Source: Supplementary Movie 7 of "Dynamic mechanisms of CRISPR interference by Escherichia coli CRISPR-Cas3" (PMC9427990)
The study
The authors rebuild the type I CRISPR-Cas3 system in vitro from purified E. coli proteins (the RNA-guided Cascade complex and the helicase-nuclease Cas3) and study how it acts on DNA, using biochemical assays and high-speed atomic force microscopy (hs-AFM). No cells are filmed.

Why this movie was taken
It belongs to the hs-AFM movies of the complex on single DNA molecules with ATP, and appears to be an independent repeat of the main-figure experiment. Cascade was pre-assembled on a 645 bp DNA with its target site 219 and 423 bp from the two ends, then placed on a mica-supported lipid bilayer at about 37 °C; Cas3 (about 100 nM) and ATP (about 2 mM) were added during imaging. Brighter means taller (probably 0 to 3 nm). The two panels show the same field; the right is probably a filtered version of the left. Coloured triangles and text are the authors' annotations; the triangle code is not given. Frame time 0.2 s; printed clock 0.2 to 48.0 s; scan area probably 150 × 150 nm.

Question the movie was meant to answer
How do the DNA molecule and the bound complex behave over time when Cas3 and ATP are present?

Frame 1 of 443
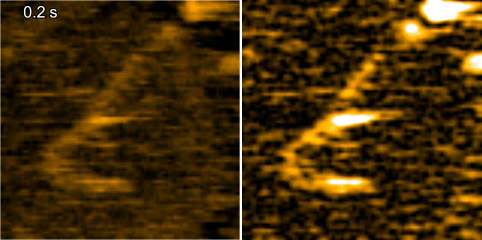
The system is a stripped-down bacterial immune reaction: one DNA molecule, the RNA-guided Cascade complex that finds the target, and Cas3, the helicase-nuclease that destroys it. Cascade recognises a PAM and pairs its crRNA with one strand, displacing the other as an R-loop. From other work, Cas3 docks there, nicks the displaced strand and uses ATP to translocate. It can stay tethered to Cascade and reel the DNA in, or, as reported for the E. coli enzyme, run away while Cascade stays on the target (PMC7074321). The experiment asks whether a single DNA molecule is bent, pulled or cut this way once Cas3 and ATP are present.

At 0.2 s the DNA lies on the lipid bilayer as a sharply bent, hairpin-like thread with no obvious break into separated fragments, although its faint stretches make full continuity uncertain. One clearly tall body sits on it, about a third of the way from one end. It is probably protein, but height alone does not say whether it is Cascade alone or Cascade with Cas3. A second bright patch, near the far end of the other arm, rises much less above the DNA in the less processed view, so a second bound protein is doubtful. The tall body's drawn-out shape along the scan lines suggests that it is loosely held and moving during the scan. The bend might reflect Cascade binding or simply how the DNA adsorbed, so it is not yet evidence of Cas3 pulling.

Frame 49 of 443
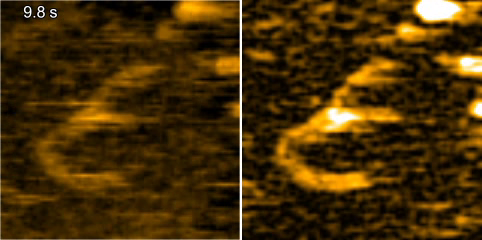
Over these 9.6 s the complex stays on its site while the DNA flexes around it, with no sign yet of reeling or cutting. One tall body persists on the thread in nearly the same place and divides it into arms of roughly 1:2 length. That matches the 219 and 423 bp flanks, so it is probably Cascade at its target; its height cannot show whether Cas3 has joined. Already that height flickers from scan to scan, falling to DNA level at 4.2 and 7.8 s and recovering within a scan or two.

The weaker bright patch on the other arm fades to DNA-like height by 1.8 s, so nothing else appears stably bound. The sharp bend relaxes into a rounded curve well away from the complex, which favours flexible DNA on a fluid bilayer over a Cascade-induced kink. The shorter arm swings and curves without steadily shortening, as expected from thermal motion. A spur beside Cascade comes and goes along the scan lines, perhaps a mobile part of the complex or tip drag.

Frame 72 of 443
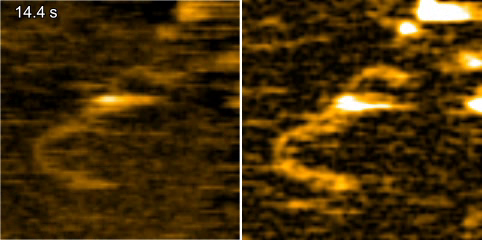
The complex is still engaged at its target, and the short arm is folding back toward it, without clear evidence yet that Cas3 is pulling. The complex shifts a little toward this arm while the arm's outer part bows into a hook, so their separation narrows gradually, from perhaps 30 to 20 nm if the scan scale is right. Reeling should shorten the arm's contour, but here the tip remains extended and mostly curls, so thermal bending explains the change as well as early translocation would.

The long arm keeps its rounded bend and roughly its length, which argues against substantial reeling from that side. The DNA next to the complex fades around 12.2 s but reconnects by 13.6 s, so this is not a cut. The complex looks taller at 12.8 s, lower at 13.6 s and tall again at 14.4 s; such flicker probably reflects a mobile protein assembly under the tip and cannot be read as Cas3 arriving.

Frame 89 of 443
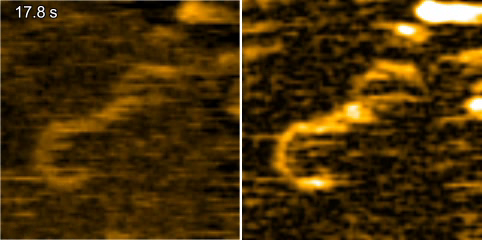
The assembly at the target keeps its place but its height jumps from scan to scan, while the DNA thread persists through it. The complex stands tall through 16.4 s, drops almost to DNA level at 16.6 s, is tall again at 16.8 and 17.0 s, falls at 17.2 s, partly recovers at 17.4 s and is low at 17.6 and 17.8 s. Changes this fast, always returning at the same site, fit a mobile assembly that the tip follows imperfectly better than a stepwise departure of Cascade or Cas3. A small bump remains at the site in the low scans.

The flicker brings no clear cut: at 16.6 s a faint thread still runs through the site into both arms, although the link to the short arm is weak at 17.8 s. That arm hooks back, and a thin line near the complex might close a small loop, but one frame cannot establish reeling. The far end of the long arm reaches less far at 17.0 to 17.8 s, which could be curling as easily as degradation.

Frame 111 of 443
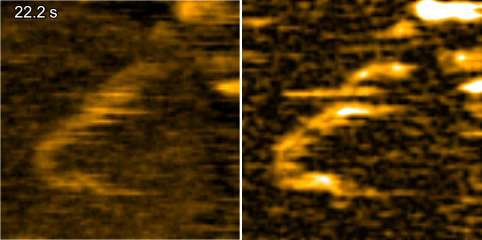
The target site still holds protein, and its height keeps flickering at the same place on the DNA. The assembly is taller again from 18.6 s, stays mostly tall and broad to 20.8 s with a dip at 19.6 s, is low at 21.2 s, appears as a streak at 21.4 s, is tall at 21.6 and 21.8 s and only moderate at 22.0 to 22.2 s. The simplest explanation is Cascade staying on its R-loop while all or part of the assembly moves under the tip; Cas3 binding and leaving would look similar. The streaks to one side of the DNA suggest a loosely held part, but they follow the scan lines.

The DNA shows no lasting shortening. The long arm's end extends again from 18.6 s, so its shorter look at 17.8 s was probably curling rather than degradation. The possible loop in the short arm does not persist, arguing against stable reeling. The gap beside the complex at 22.2 s is bridged by a thread in the less processed view, so it is not convincing as a cut.

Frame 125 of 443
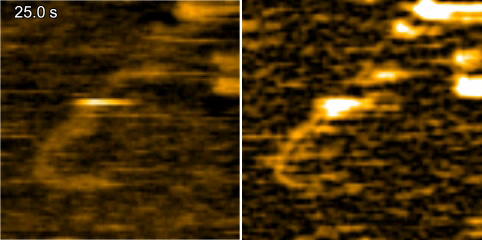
The protein at the target goes on flickering, with its tallest reading of the interval in a single scan. The site is moderately tall at 22.4 to 22.8 s, lower at 23.2 s, very tall at 23.4 s and low again at 23.6 s. It then reads as a narrow streak at 24.0 s, a compact body well above the DNA at 24.6 s and a thin, tall streak at 25.0 s. Swings from one 0.2 s scan to the next, always at the same place on the DNA, strengthen the case that Cascade stays on its R-loop and that the assembly, or a loosely held part of it, changes position under the tip. Repeated visits by Cas3 remain possible, because height cannot identify the protein.

The thread beside the complex is visible again by 22.6 s, which further weakens the cut reading. The complex moves perhaps 10 nm toward the short arm between 24.0 and 25.0 s, but this arm still extends outward and no loop forms. The long arm keeps its bend and, in the less processed view, its reach. The movement therefore looks like thermal drift on the fluid bilayer, with no sustained reeling yet.

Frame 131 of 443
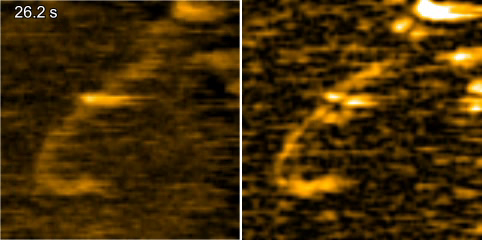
The short arm swings open and straightens while Cascade probably keeps its hold on the target, the opposite of what sustained Cas3 reeling would produce. At 25.0 s this arm bends over soon after leaving the complex; from 25.6 to 26.2 s it runs out almost in line with the DNA on the other side. It still reaches at least about 40 nm, and perhaps 70 nm if the faint outer stretch toward a neighbouring tall body belongs to it and the scale is right. That would be close to a full 219 bp arm, so thermal relaxation on the fluid bilayer explains the swing best.

The protein keeps flickering without leaving its site: it is broad at 25.6 s, low at 26.0 s and tall again by 26.2 s, too quick to read as Cas3 binding or release. A gap beside it in the filtered view is bridged in the other view at 25.8 s, so I see no cut. The long arm keeps its bend and approximate reach.

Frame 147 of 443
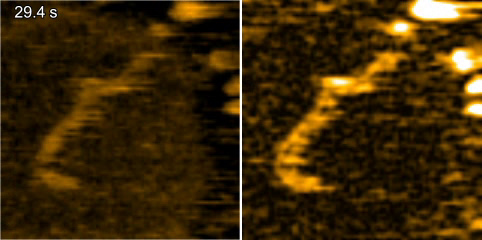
Cascade probably keeps its grip on the target, and the DNA goes on rearranging around it with no sign of Cas3 reeling or cutting. The assembly is tall from 26.2 to 27.8 s, low at 28.4 s, tall at 28.8 s and low again at 29.4 s, always at the same junction between the two arms. This fits the earlier view of a mobile assembly, not stepwise loss of protein.

The complex drifts roughly 10 nm away from the bend in the long arm, while the stretch beyond the bend shortens by a similar amount. The bend has therefore probably shifted along a thread of nearly constant length, so the shorter end is weak evidence for degradation. The short arm stays open.

From 28.4 s the DNA takes a sideways step through the complex. Cascade is known to bend its target, so this could be that bend seen when the protein reads low, but scan-line smearing could exaggerate it.

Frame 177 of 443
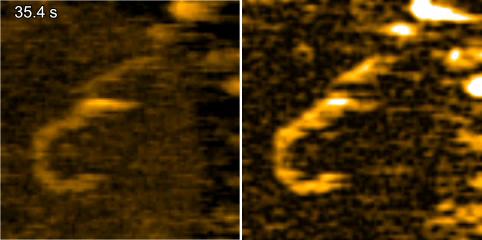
Cascade, probably still locked on its target, moves back toward the bend in the long arm by roughly 10 nm, with pauses and a reversal, while the DNA rearranges around it. As this gap closes, the stretch beyond the bend grows by a similar amount and the bend opens into a broad curve. That supports DNA of nearly constant length sliding and curling on the fluid bilayer, and argues against degradation from that end; Cas3 reeling would remove contour.

The sideways step persists at 30.4 s but has largely straightened by 31.4 s, so my suggestion of a Cascade-induced bend is weaker. The assembly regains height by 32.4 s, dips at 33.4 s and is tall again at 34.4 and 35.4 s, so protein remains.

The short arm stays open, but its junction with the complex looks thin or separated at 34.4 and 35.4 s. A similar separation at 32.4 s closed by 33.4 s, and the less processed view shows the arm nearly reaching the complex, so a cut is possible but unproven.

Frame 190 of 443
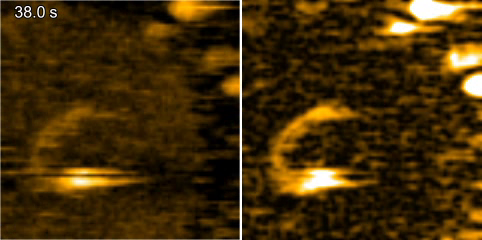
The short arm and the protein at the target disappear almost together, the most abrupt change so far. The arm still reaches outward through 37.0 s and looks joined to the complex, so the earlier gap was probably not a completed cut. At 37.2 s only a short, hooked remnant lies against a still tall complex. By 37.4 s, in the less processed view, both the arm and the protein height are gone; the other view blends neighbouring scans and still shows the complex. The visible thread falls from about 150 to 95 nm if the scale is right, while the long arm remains as a curved thread of similar reach.

The arm could have folded back, been reeled in by Cas3, lifted off the bilayer or been cut free. The hook at 37.2 s favours retraction first. Losing roughly 45 nm within 0.4 s, however, means more than 300 bp/s, at or above the upper end of the 89 to 316 bp/s mean speeds reported for Cas3 from E. coli and T. fusca (PMC7074321). Steady translocation alone would need to be exceptionally fast, and no separate fragment is seen, so neither reeling nor a double-strand break is established.

Streaks appear inside the curve at 37.6 s, and from 38.0 s a tall body lies at the long arm's far end. It may be Cascade, with or without Cas3, moved from the target, or another protein arriving from solution; height cannot tell.

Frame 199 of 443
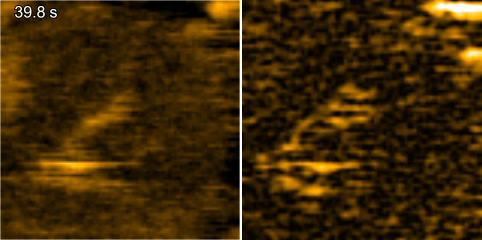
The surviving DNA stays on the bilayer and abruptly changes shape, while the protein at its far end proves to be only a brief occupant. The tall body sits there until 38.6 s, but in the less processed view it is gone by 38.8 s and that stretch is at DNA-like height with the thread still in place, so the protein left without visibly cutting there. A lower, streaked body appears just outside the bend in the same scan. It could be the same protein after a jump or another from solution; Cascade and Cas3 cannot be told apart.

At 38.8 s the rounded curve also opens into a V: the end nearest the former target straightens and turns outward, and the bend itself shifts the other way while the neighbouring bodies stay put. By 39.0 to 39.6 s the thread measures roughly 120 to 125 nm if the scale is right, against about 95 nm just after the short arm vanished. Some contour has therefore come back into view. That could be part of the short arm unfolding or released from a loop, or the long arm lying flatter, and it weakens the case for a freed fragment.

At 39.8 s the neighbouring bodies shift along with the DNA, so that displacement is drift of the scanned area. The thread looks doubled and broken near the bend in the view that blends scans, so a second cut is unproven.

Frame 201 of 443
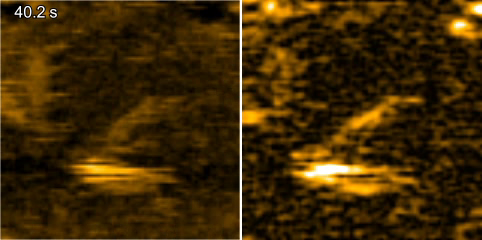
A protein stays close to the bend of the remaining DNA and now stands taller there, most likely a loosely held visit to the thread. The low, streaked body seen near the bend since 39.0 s gains height at 40.0 and 40.2 s. It could be the protein that left the far end, or Cascade or Cas3 from solution. Its drawn-out shape along the scan lines suggests that it moves while being scanned, so firm binding or active pulling cannot be claimed.

The stretch toward the former target reads again as one thread with an outward-turned tip, so the doubling at 39.8 s was probably motion during scanning. Its join with the other stretch is faint and partly hidden by the protein, which leaves a second cut possible but unsupported. The DNA shows no clear shortening, and its sideways displacement is shared with neighbouring bodies, hence field drift. No separate third arm is visible, so the short arm is missing, hidden under the protein or now part of the thread.

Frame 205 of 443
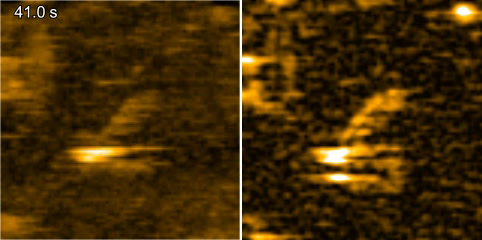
A protein remains at the bend of the surviving DNA, and its hold now looks longer-lasting than a passing touch. It reads tall in every scan from 40.2 to 41.0 s, always near the junction of the two stretches, so "loosely held visit" may have understated the contact. Its outline still shifts between a long streak, a compact body and two bands, as expected from a mobile protein, and Cascade and Cas3 remain indistinguishable.

Beyond the protein, the far stretch looks like two strands joined at their outer end, more widely separated at 41.0 s. This might be DNA folded back into a small loop held by the protein, which Cas3 reeling could produce. Thermal curling, or a scan-line trail from the protein, is at least as likely. The second tall spot at 41.0 s lacks a clear match in the less processed view, so it is not evidence for another bound protein.

The stretch toward the former target keeps roughly its length, about 70 nm if the scale is right, and the shared displacement with neighbouring bodies is field drift.

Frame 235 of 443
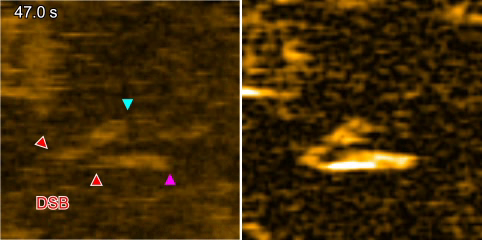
The DNA stretch toward the former target shortens twice, and only the second shortening lasts. At 42.8 to 43.0 s both stretches draw in around a banded protein at the bend, this one to about 45 to 50 nm if the scale is right. By 43.2 to 43.4 s it is back near 75 nm. A reel-and-release by Cas3 would look like this, but so would thermal curling or scan distortion, so a drop of this size is not by itself proof of a motor.

The stretch then stays near 70 to 80 nm until 45.6 s. Its tip pulls in sharply at 45.8 s and stays back through 47.0 s, leaving about 40 to 60 nm. The other stretch does not lengthen to match, which argues against simple sliding around the bend. ATP-driven translocation by Cas3 would take up contour this way, and the authors print "reel" from 45.4 s, just before the drop.

They mark a double-strand break at the bend at 47.0 s. The less processed view shows the two stretches separated there; the other view blends neighbouring scans and still joins them, so the cut needs to persist. Protein height at the bend flickers throughout, low at 42.2, 44.0 and 46.2 s and tall in between, as it did earlier at the target.

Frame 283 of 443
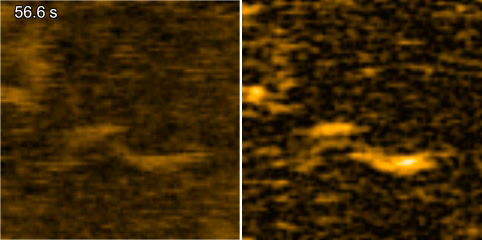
The DNA now behaves mostly as two pieces, so the authors' double-strand break at the protein-occupied bend is well supported. The two stretches read as separate by 48.6 s and in most scans to 56.6 s, although they touch or overlap from 49.4 to 50.0 s and a thread seems to run between them at 52.0 s. The stretch that lay beyond the bend shifts away by perhaps 10 to 15 nm while the other stays near its place and the neighbouring bodies barely move. Uncut DNA should keep them coupled at the bend, and field drift would carry everything together. The momentary contacts could be free ends meeting, but a thin residual link is not excluded. Cas3 acting with ATP is the likely cutter, although its nuclease step cannot be seen.

Tall protein signal on the piece beyond the break comes and goes: it is high at 49.4 and 49.8 to 50.0 s, near DNA height by 50.4 s, and briefly higher again at 52.2 s and around 56.0 s. Protein has probably left the break for most of this time, with short returns or residual binding possible. Neither piece shortens steadily: one stays near 50 to 60 nm, and the other reads 30 to 50 nm as a faint tail moves in and out of view, which argues against continued processive degradation.

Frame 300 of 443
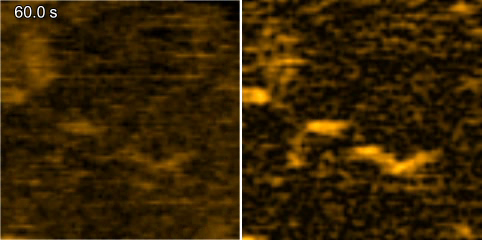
Both DNA pieces persist after the break with no clear further loss, so Cas3 does not appear to be reeling or degrading them now. The longer piece stays near 60 nm if the scale is right, changing only from a smooth curve to a shallow V by 60.0 s. The shorter one looks compact at 58.8 s, but at 58.2 and 60.0 s a faint tail hooks back from its outer end. If that tail is DNA, the piece is about 40 to 55 nm long and its compact readings are underestimates, which favours curling over trimming.

The facing ends come close at 57.2 s and again at 58.8 s, when the less processed view almost joins them, then part again by 60.0 s. Two free ends brushing past each other by thermal motion would do this, although a faint residual link is not excluded. No lasting tall body returns to the break, consistent with protein having left; the brief bright patches on the longer piece do not last enough to indicate rebinding.

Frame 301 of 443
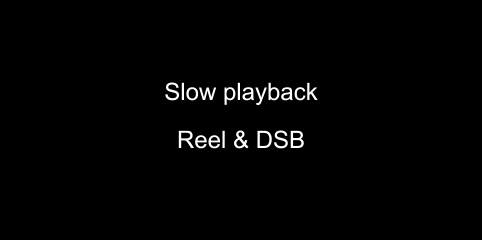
The DNA shows nothing new here: the continuous record stops at 60.0 s with the molecule in two pieces and no lasting protein at the break, and a title card announces a slow replay of "Reel & DSB". What follows should be the same molecule seen again, so any reeling or cutting in it is not a second event or independent support.

The card shows that the authors read reeling and the double-strand break as the key events. That fits the proposed Cas3 mechanism, in which ATP-driven translocation draws in DNA before the nuclease completes the cut, but the title is their interpretation. The replay can test the order: reeling predicts that one stretch loses contour toward the protein while the DNA is still joined, and only then separates there. Curling would leave the contour unchanged, and a cut made first would separate the pieces before any shortening.

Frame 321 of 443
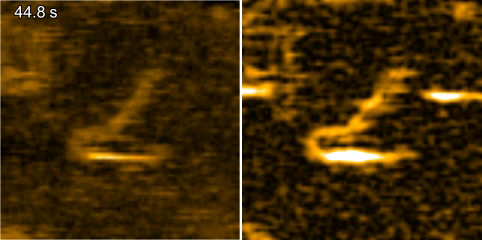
The replay returns to the state just before the proposed reeling: at 44.8 s the DNA is still one thread, curving without a break from one stretch through the bend into the protein-occupied stretch. Since this is the molecule already seen, it is a baseline and not a new event. If the scale is right, the stretches measure roughly 75 and 65 nm. Together they come to about 140 nm, close to the 144 nm expected for the 423 bp flank. On the same scale, however, the long arm alone traced to only about 105 nm before 36.6 s and both arms together to about 150 nm. The total therefore cannot show that the short arm is missing; much of it may be back in this thread, or the long arm may now simply lie more fully extended.

The protein stands tall just past the bend, with a thin tail, probably DNA, continuing beyond it. Its shape is stretched along the scan lines, so its exact contact point is uncertain, and height cannot separate Cas3 from Cascade. The faint line inside the curve also follows the scan lines, so no reeled loop is evident yet. A later loss of contour while this bend stays joined would support reeling before cutting.

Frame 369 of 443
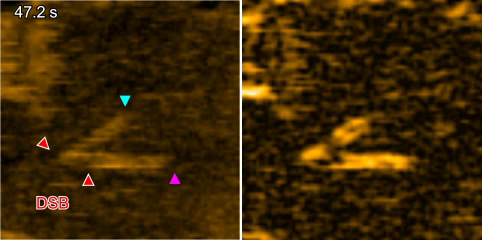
The slow replay of this same molecule supports reeling before cutting, though not decisively. The stretch toward the former target keeps its full reach, roughly 75 nm if the scale is right, through 45.6 s, then its tip pulls in within one scan at 45.8 s. From 45.8 to 47.2 s it fluctuates around 40 to 60 nm and does not re-extend. The far end of the other stretch hardly moves out, so simple sliding around the bend fits poorly.

About 30 nm, or 90 bp, in 0.2 to 0.4 s means roughly 200 to 450 bp/s. The lower part of that range lies within the 89 to 316 bp/s mean speeds reported for Cas3 from E. coli and T. fusca (PMC7074321), but the change is just as abrupt as a thermal flip. The shortening at 42.8 to 43.0 s, which reversed within 0.4 s, shows that this DNA can draw in similarly without being cut; this one lasts longer. The retracting DNA blurs and breaks up from 46.0 to 46.8 s, so coiling could hide contour.

The two stretches look separate at 47.0 s in the less processed view, where the authors first mark the break, but appear joined again at 47.2 s. The link is already hard to trace from 46.0 s, so an earlier cut is not excluded. Meanwhile the protein splits into bands, dips and partly recovers, suggesting a mobile assembly at the bend.

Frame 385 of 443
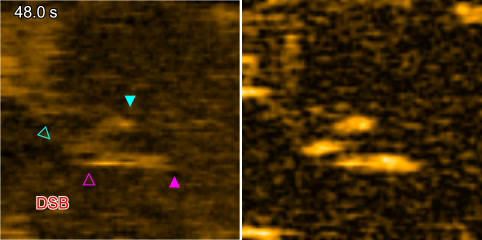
The DNA now parts at the bend, and the lasting separation of the double-strand break dates to about 47.4–47.6 s. At 47.4 s the stretch toward the former target reads as one thread reaching the bend, faintly in the less processed view, so the break inside that stretch at 47.2 s was probably motion between scan lines. The lasting separation lies on the other side of the bend, against the protein-occupied stretch: it is clear by 47.6 s and persists to 48.0 s. The momentary gap there at 47.0 s means that the cut could be slightly earlier, with the ends still close. Streaks there at 47.6 s suggest freshly freed, mobile ends.

The authors' new open markers at 47.8 s probably denote those ends. Both pieces keep roughly 45 to 60 nm if the scale is right, so neither shows clear further reeling or trimming. The shorter piece splits again at 48.0 s, but this resembles the earlier transient gap, not a second cut. Shortening from 45.8 s thus precedes clear separation, as reeling before cutting predicts, although the Cas3 nuclease step itself stays unseen.

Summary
Cascade uses its crRNA to open target DNA into an R-loop. From other work, Cas3 docks there, nicks the displaced strand and uses ATP to reel in or travel along the DNA, degrading it. From 0.2 to about 37.0 s a tall body, probably Cascade, stays at a site dividing the DNA roughly 1:2, as the 219 and 423 bp flanks predict. Its height flickers from scan to scan while both arms bend and swing, without lasting shortening. Between 37.0 and 37.4 s the short arm hooks back and vanishes together with the protein height, and the visible thread falls from about 150 to 95 nm. From 38.8 s it lengthens again, to about 125 nm and then about 140 nm by 43.4 s, so a cut at this point is not supported over folding, looping or lifting.

From about 40 s a protein occupies the bend of the remaining DNA. The stretch toward the former target draws in briefly at 42.8 to 43.0 s and re-extends. It then shortens from roughly 75 to about 50 nm from 45.8 s, this time without recovering. The DNA separates lastingly at the bend by 47.6 s. Two pieces persist to 60.0 s, with brief contacts and no clear further degradation.

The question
The movie answers this partly. The DNA flexes for most of the recording, with protein flickering at the target (frames 1–185), then shortens abruptly and breaks. The break is the firmer result: separation appears at 47.6 s (frame 238, replayed up to frame 385) and holds in most scans through 60.0 s, although the pieces meet again around 49.4–50.0, 52.0 and 59.0 s. Reeling before cutting is supported by the lasting shortening from 45.8 s (frames 229–235). However, a similar shortening at 43.0 s (frame 215) reversed within 0.4 s, curling could hide contour, and the link is hard to trace from 46.0 s, so the mechanism and order are not certain. Height cannot identify Cas3 or show ATP use. The replay shows the same scans, so it adds no independent support, but the companion recording (Supplementary Movie 6) carries the same labelled order, reel and then break.

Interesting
First, the probable Cascade assembly repeatedly loses and regains height at one site from the first seconds to 37 s, usually within one to three scans. This could be a mobile assembly, Cas3 visiting, or poor tip tracking. I am confident of the flicker, not its cause. Controls without Cas3, and labelled Cas3 with single-molecule fluorescence, would help.

Second, the thread loses about 50 nm at 37 s and most of that length is visible again by 43.4 s. The short arm may have been looped or folded and then released, or it may be lost while the long arm lies flatter than before. My confidence is low, because the scanned area drifts at 39.6–40.8 s and the short arm cannot be followed through it. It is therefore also uncertain how far the final break lies from the target. End-labelled DNA and mapping of cut sites could distinguish these.

Third, DNA shortens by about 25 to 30 nm within 0.4 s, then breaks, and neither piece is clearly degraded afterwards while protein height becomes intermittent. This could be a brief reeling burst followed by cutting and release; about 90 bp in 0.4 s is within the 89 to 316 bp/s mean speeds reported for Cas3 (PMC7074321). My confidence is moderate for the sequence and low for the mechanism. ATP-free, helicase-dead and nuclease-dead Cas3, each tested on many molecules, would separate reeling, cutting and thermal curling.

